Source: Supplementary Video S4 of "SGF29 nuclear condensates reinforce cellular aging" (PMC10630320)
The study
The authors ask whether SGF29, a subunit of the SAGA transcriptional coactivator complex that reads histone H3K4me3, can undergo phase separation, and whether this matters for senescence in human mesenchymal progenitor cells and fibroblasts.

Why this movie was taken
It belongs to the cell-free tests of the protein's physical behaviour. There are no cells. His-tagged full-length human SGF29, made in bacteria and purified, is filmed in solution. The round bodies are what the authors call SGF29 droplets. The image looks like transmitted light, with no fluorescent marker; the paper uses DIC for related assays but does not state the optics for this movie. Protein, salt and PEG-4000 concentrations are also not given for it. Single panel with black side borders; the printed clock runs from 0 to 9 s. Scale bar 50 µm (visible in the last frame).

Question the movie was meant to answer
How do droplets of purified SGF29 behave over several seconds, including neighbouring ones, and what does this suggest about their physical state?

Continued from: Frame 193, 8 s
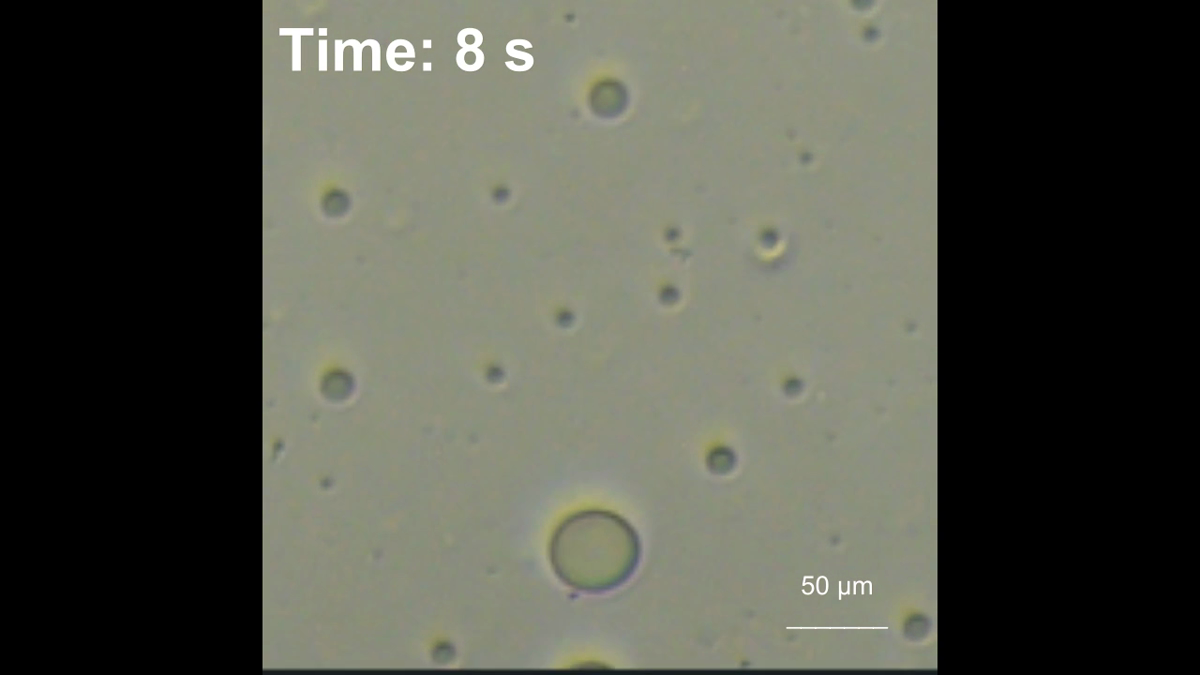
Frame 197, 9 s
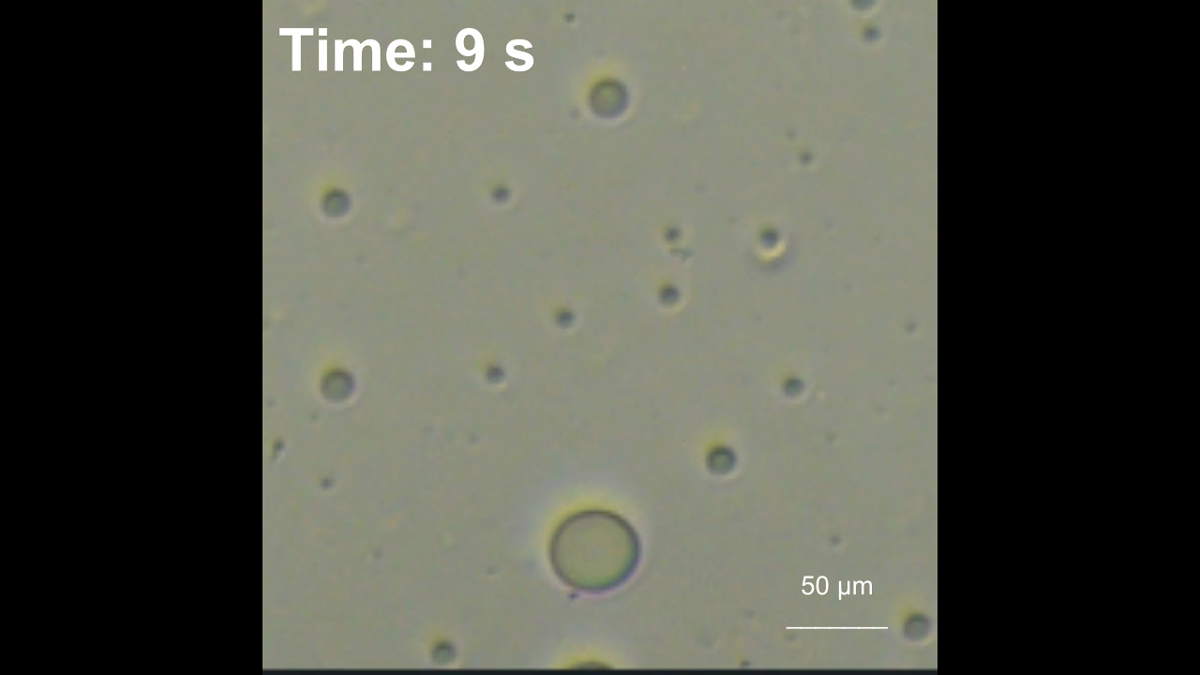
The fused SGF29 droplet shows no further rounding, staying at about 45 by 41 µm. Loose bodies that drifted 17 µm or more before the last new picture also hold their exact places, so the same picture is still on screen although the clock has reached 9 s. Whether the slight oval is still relaxing or is pinned to the glass therefore remains open, as does the fate of the tiny body at its rim.

The case for a liquid still rests on the large pair: two droplets became one and rounded over a few clock seconds, so SGF29 molecules in the dense phase can rearrange and flow. Purified SGF29 evidently needs no chromatin or other SAGA subunit for this. The movie does not measure viscosity or molecular exchange, which would need a test such as photobleaching recovery, and cannot show whether SGF29 behaves this way at nuclear concentrations.

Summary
Purified SGF29 separates into a protein-rich dense phase without chromatin or other SAGA subunits, possibly helped by a crowder. Droplets are already present at 0 s, so their formation was not filmed. The movie holds only ten distinct pictures, about one per clock second, so stillness within a second means nothing. Flow carries loose bodies past in-focus droplets that stay put, probably because they rest on glass.

A small droplet is brought against a stationary partner by 1 s, swings around it at almost constant separation by 2 s, and by 3 s a single round body about 14 µm wide remains, most likely their fusion product. Two large neighbours (about 36 and 29 by 27 µm) stay separate for several seconds. The smaller first shifts about 3.5 µm along the larger, then slowly widens and rounds. By 5 s the rims on their facing sides fade, probably as the film of dilute solution thins. Between the 5 s and 6 s pictures they fuse into an oval about 53 by 38 µm. Surface tension, the likely driver, rounds it slightly by the 7 s picture (52 by 38 µm), much more by 8 s (46 by 41 µm) and hardly further by 9 s (45 by 41 µm). Neck opening was missed.

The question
Neighbouring SGF29 droplets can fuse and round up within seconds, so the dense phase behaves as a liquid on this timescale. The movie answers this clearly for the large pair: 5 s shows two bodies, 6 s one oval, 9 s a near-circle. A set gel would have kept a notch. The small pair (2 s versus 3 to 5 s) agrees, less securely because overlap can hide a height difference.

The answer is partial for physical state in detail. Coarse, perhaps uneven sampling prevents measuring viscosity, some elasticity remains possible, and molecular exchange was not tested. Most other droplets met no partner. Nothing here establishes condensation at nuclear concentrations or a role in senescence. In Video S1 of the study, EGFP-SGF29 condensates about 1 µm across in an hMPC nucleus approach and join over tens of minutes, so the speed seen here does not carry over to cells.

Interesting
1. The large droplets sit close for about 5 s, then merge within one picture interval. Film drainage or surface repulsion may limit fusion more than internal viscosity does. I am moderately sure of the delay, less of its cause. High-speed imaging while varying salt and PEG, or pushing droplets together with optical tweezers, would separate these.

2. The merged droplet's rounding is uneven: fast, nearly stalled, then fast again. Its projected area falls by about 7 to 8% from 6 to 9 s, while its volume, if it is round in cross-section, stays constant and matches its parents within a few per cent. This argues against a flat, spread droplet, with moderate confidence. The stall could be an edge that stuck and slipped, or unequal real time between pictures; confidence in either is low. Side-view imaging on coated and uncoated glass, with the true time stamps, would test it.

3. Before fusing, the free outline of the smaller large droplet grows from about 27 by 29 to 29 by 30 µm with no visible incoming droplet. It could be spreading, changing height or focus, or finishing an earlier merger hidden along the viewing axis. Confidence in any one cause is low. Fluorescent SGF29 and fast z-stacks would show whether its volume increases.

